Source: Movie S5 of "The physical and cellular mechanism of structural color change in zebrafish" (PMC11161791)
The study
The authors use scales isolated from wild-type adult zebrafish to ask how iridophores, cells that reflect light from stacks of membrane-enclosed guanine crystals, change their color. They combine electron microscopy, X-ray diffraction, live imaging and drugs.

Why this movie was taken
It is part of the live imaging of crystals under drug treatment. Iridophores were treated with nocodazole, which depolymerizes microtubules (drug treatments used 10 µM); untreated cells were filmed separately as the control. Crystals are labelled with the dye JF549, which stains them most intensely at their free ends. Imaging was by Airyscan confocal. The movie is a single grayscale panel; it appears to be inverted, so that stained material would be dark, but the paper does not state this. The caption mentions one iridophore, while the field shows several elongated outlines. The printed clock runs from 00:00 to 09:06, with no unit given; minutes:seconds is likely (about 14 s per frame over 40 frames). Scale bar 5 µm.

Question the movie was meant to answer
How do the crystals behave over time in iridophores whose microtubules have been depolymerized?

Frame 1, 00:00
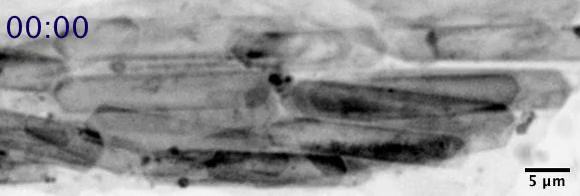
An iridophore makes structural color with stacks of thin guanine plates, each enclosed in its own membrane and separated from the next by cytoplasm. Light reflected from successive layers interferes, so plate spacing and tilt set the reflected wavelength. Work on zebrafish iridophores has shown that norepinephrine shifts this color by tilting the crystals together by about 20°, and that dynein inhibition blocks the shift. Microtubules run between the crystals from organizing centers near the cell poles, so dynein is proposed to pull on the crystal membranes along these tracks. Nocodazole removes the tracks, testing whether crystal motion or positioning depends on them.

At the start, the crystals are still in an ordered array: elongated plates, the longest about 24 µm from end to end, lie nearly parallel and overlap. Several have angular, faceted ends, so I read these outlines as crystals or small stacks rather than separate cells; at this length some may be two plates overlapping end to end. Assuming inverted contrast, JF549 stains some edges, tips and patches most strongly; these may be exposed crystal ends, tilted plates or overlapping layers. The array therefore has not grossly collapsed, although microtubules are unlabelled, so their loss cannot be confirmed here. One still frame also cannot show whether the crystals are moving.

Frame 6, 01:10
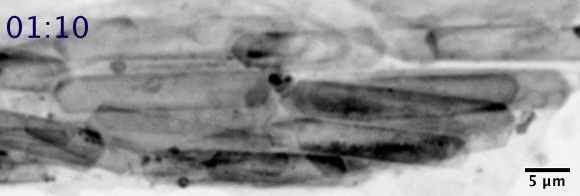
The crystals hold their places over this first 70 s or so (if the clock is in minutes and seconds). Plate edges, overlaps and angular ends shift by only about 0.03 µm, and I see no plate sliding, rotating or leaving the array. In the paper's untreated iridophore, filmed at the same 14 s interval, crystal edges shift about 0.3 µm over the same time, some by more than 0.5 µm, and neighbours go in different directions. The treated crystals are thus far quieter, as expected if dynein has lost its tracks, though this compares one field with another.

What does change is the staining on a still plate. The dense JF549 patch along the lower plate begins to pull back from the plate's outer end, its centre moving almost 1 µm inward while the plate's outline stays put. A slow tilt, dye moving in the membrane around the crystal, or a small local change of depth could do this.

Outside the array, blurred bodies beside the crystal tips wobble by about a micron between frames, so the preparation is not wholly immobile. The array itself keeps its order, so microtubules are not needed from moment to moment to hold it together.

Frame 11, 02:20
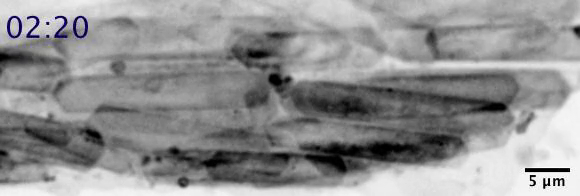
The crystals stay locked in their array through a second minute: plate outlines, angular ends and overlaps keep their positions to within about 0.1 µm, with no sliding or gross rotation. Beside the crystal tips, the faint blurred bodies still wobble by about a micron but return to the same small patch, so they are probably tethered or confined rather than free in the fluid. A small rod-shaped body close to them stays put and is probably attached to the cell.

Within this still layout, JF549 staining keeps redistributing. The dense patch on the lower plate moves another 0.7 µm or so away from the plate's outer end, and the inner end of the dark plate begins to darken. Small pale-centred rings also emerge on the dark plate, in fixed places; they could be vesicles lying on it. The strongly stained wedge at the lower edge does not change.

Fixed outlines are weaker evidence against tilting than against sliding: a roughly 20° tilt about the long axis from flat would narrow a plate by only about 6%. A stained patch that migrates along a motionless plate could therefore mark a slow tilt, though dye movement or a change of depth would look the same.

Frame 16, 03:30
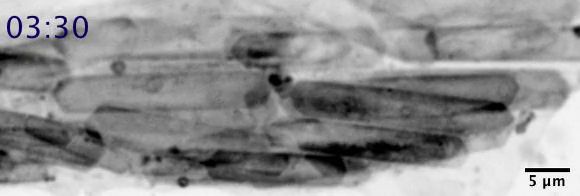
The crystals remain parked for a third full interval, now about three and a half minutes in, with plate edges, faceted tips and overlaps holding position. The strongly stained wedge at the lower edge also keeps its place and its sharp facet.

The stain on the plates does not hold still. On the lower plate the dense JF549 patch shifts roughly another 0.8 µm inward, thinning toward the plate's outer end and filling in toward the inner end, as it has since the start. The dark plate darkens at its inner end too, while its middle pales and a larger ring begins to show there. Both patches therefore move toward the place where the crystal ends meet, while both plates keep their borders. A common direction suggests a shared cause, such as a slow tilt of neighbouring plates or a gradual change in how the optical section cuts slanted ones; dye spreading along the membranes is another possibility.

Small ring-shaped bodies, possibly vesicles, stay put beside and over the plates. Stalled organelles would fit lost microtubule tracks, though anchoring would look the same. The array shows no loosening under the drug.

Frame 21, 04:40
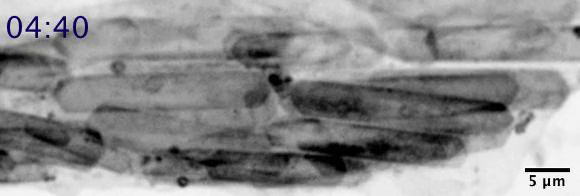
The crystals remain stationary past four and a half minutes: plate edges, faceted ends and overlaps hold their places to about 0.1 µm, as do the attached rod and the small rings on and beside the plates.

The dense JF549 patch on the lower plate continues inward by about 0.7 µm and now occupies mainly the plate's inner half; since the start its centre has travelled about 3 µm along a plate whose end has moved less than 0.2 µm. This is too far to be sliding of the crystal, so the stain, the tilt or the depth of section must be changing. A thin stained streak just below the inner end of the dark plate also starts to thicken.

Beside the crystal tips, the blurred bodies keep wobbling within the same small patch, and an extra one appears briefly before fading. They show no directed transport.

Plates this large should diffuse very slowly in viscous, crowded cytoplasm, so losing active pulling could leave them parked without any other anchor. No norepinephrine addition is described here, so this stillness bears on spontaneous motion, not on whether the cell could still respond to the hormone.

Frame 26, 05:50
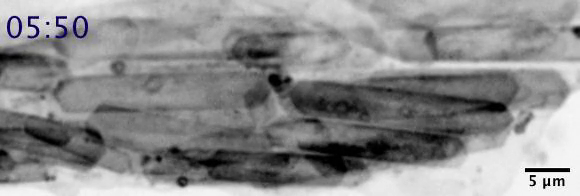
The crystals are still parked, nearly six minutes in: plate edges, faceted ends and overlaps keep their positions, and I see no sliding or rotation. The inward shift of the dense patch on the lower plate pauses in this interval.

Staining now builds in place elsewhere. The streak below the inner end of the dark plate darkens and spreads into a cap, and dark stain spreads within the wedge at the lower edge while its outer facet stays sharp. The ring on the neighbouring paler plate becomes clearer in the second half of the interval, roughly doubling in contrast, while the two rings on the dark plate stay visible where they were. None of these moves sideways, so vesicles arriving by transport is unlikely.

A shift of focus is the obvious alternative, but small bodies attached at the cell margin stay as sharp as before, which argues against a shift of the whole field. A local change in depth or tilt, or further dye binding to exposed membrane, could still explain it.

If the rings are vesicles, their fixed positions fit an absence of microtubule transport, though confinement between the plates and the cell membrane would hold them too.

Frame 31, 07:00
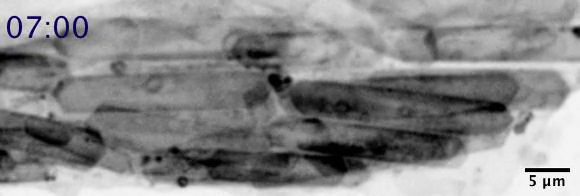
The crystals make no visible move through the seventh minute: plate edges, faceted tips and overlaps hold place, as does the pale gap where several crystal ends meet. A gap like that might let plates slide or rotate, yet none closes into it, so tight contact on every side is probably not all that keeps them still. Their large size, viscous cytoplasm or remaining cytoskeleton could also contribute, and the lack of motion fits lost microtubule-based pulling without proving it.

Staining at the inner plate ends changes most. The cap below the dark plate's inner end darkens faster than in any earlier interval, and in the dense cluster beside it a faint lower body darkens while the two upper bodies stay where they were. JF549 is known to stain free crystal ends most strongly, so this may be dye gathering at ends that are becoming exposed or tilting into the section.

On the dark plate both rings remain in place; the smaller one softens part-way through but is still visible. Outside the array, the pair of blurred bodies keeps wobbling without leaving its patch, as expected for tethered or confined material.

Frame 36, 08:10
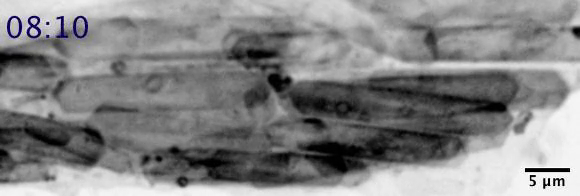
The crystals remain parked past eight minutes, and the point where plate edges converge to a strongly stained tip shows this best. The edges meet at the same angle in every frame, and the tip and neighbouring faceted ends shift by less than about 0.1 µm. In a plate about 10 µm long, a 2° in-plane pivot would carry one end about 0.3 µm relative to the other, which would be detectable here, so any swivelling is smaller than that. A small tilt out of the plane could still go unseen.

Staining continues to gather at the inner ends: the cap beside the dark plate and the lower body of the neighbouring cluster darken further, without moving. The larger ring on the dark plate sharpens abruptly at the start of the interval and then stays, and the smaller one persists next to it. Outside the array, the blurred bodies wobble within their usual patch.

The plates show no sustained or back-and-forth pulling. Untreated crystals do: in the control movie their stained tips jitter by about 0.2 µm around a slower drift, roughly ten times the scatter here. That contrast supports a need for microtubules in the motion, though only one field represents each condition.

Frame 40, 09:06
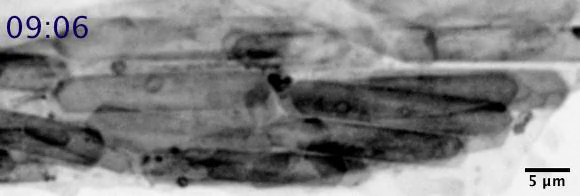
The crystals finish the movie almost exactly where they began. Over this last minute the faceted ends and the converging strongly stained tip keep their positions, and over nine minutes no tracked plate end moves more than about 0.3 µm. The outer end of the array and the attached rod have crept 0.1-0.3 µm inward, smoothly and without reversals. Frames about 14 s apart would also catch rapid wobbling as scatter in plate position, and I see none. Small out-of-plane tilts remain possible.

Staining has changed far more than position: the dense patch on the lower plate now lies about 3.5 µm inward of where it started, and the inner ends of the plates are darker than before. Both rings on the dark plate remain where they were. The blurred bodies beside the crystal tips largely fade from their patch after 08:24.

The simplest reading is that without microtubules, dynein has no tracks along which to pull the crystals, while their size and viscous surroundings leave them parked. The untreated control strengthens this, because one of its crystal tips advances by about 3 µm over a similar time while jittering. Microtubule loss is still not shown directly, and neither movie shows the same cell before and after the drug.

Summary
Zebrafish iridophores reflect light from stacks of membrane-enclosed guanine plates, whose spacing and tilt set the color. Other work supports dynein-dependent tilting of these plates, probably by pulling along microtubules. Nocodazole should remove those tracks, although microtubules are not visible here.

The treated crystals keep their layout throughout. From 00:00 to 09:06, long plates retain their outlines, faceted ends and overlaps. Tracked plate ends move at most about 0.3 µm, as a smooth inward creep at one end of the array, with no back-and-forth motion, rotation or collapse.

Inside this fixed layout, JF549 staining redistributes. The dense patch on the lower plate shifts about 3.5 µm inward, mostly before 04:40, while the dark plate's inner end darkens. From about 04:00 a stained cap grows below that end. The wedge at the lower edge fills in but keeps its sharp facet. Rings emerge on the dark plate by about 02:00-03:00 and stay. Slow tilting, dye redistribution or a local change of depth could explain this; a focus shift of the whole field is less likely, because small bodies at the margin stay sharp. Blurred bodies outside wobble within one patch, probably tethered or confined.

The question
With nocodazole, the crystals remain almost stationary in the image plane for about nine minutes, if the clock reads minutes and seconds. Over 70 s, plate edges shift typically 0.02-0.04 µm. In the paper's untreated iridophore, filmed at the same interval, they shift about 0.2-0.3 µm, tips jitter, and one advances about 3 µm.

The movie therefore answers the question well for in-plane motion: spontaneous crystal movement is about tenfold lower than in the control, consistent with lost microtubule-based pulling. It cannot exclude small or slow tilts, because one focal plane barely reports them. With one field per condition and no view of microtubules, it cannot prove the cause; responsiveness to norepinephrine was not tested here.

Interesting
1. Stain migrates along plates that do not move: the lower plate's dense patch travels about 3.5 µm while its plate end shifts less than 0.2 µm. The movement is clear; its cause is uncertain. Z-stacks with simultaneous reflectance spectra would separate tilt from dye movement and depth.

2. Staining grows at inner plate ends. The cap darkens strongly from about 04:00, and in the nearby cluster a faint lower body, present from the start, darkens until the group looks heart-shaped, while the upper two bodies stay put. Crystal ends may be becoming exposed or tilting into the section. I am fairly sure of the change. Repeating it with a membrane marker, with and without nocodazole, would test this.

3. Rings on the dark plate emerge in place by about 02:00-03:00 and persist to 09:06. They could be vesicles trapped against the crystal membrane. I am fairly sure they are real, but appearance in place suggests a change of staining or depth, not arrival. Membrane or endosome markers in z-stacks, then correlative electron microscopy, could identify them.

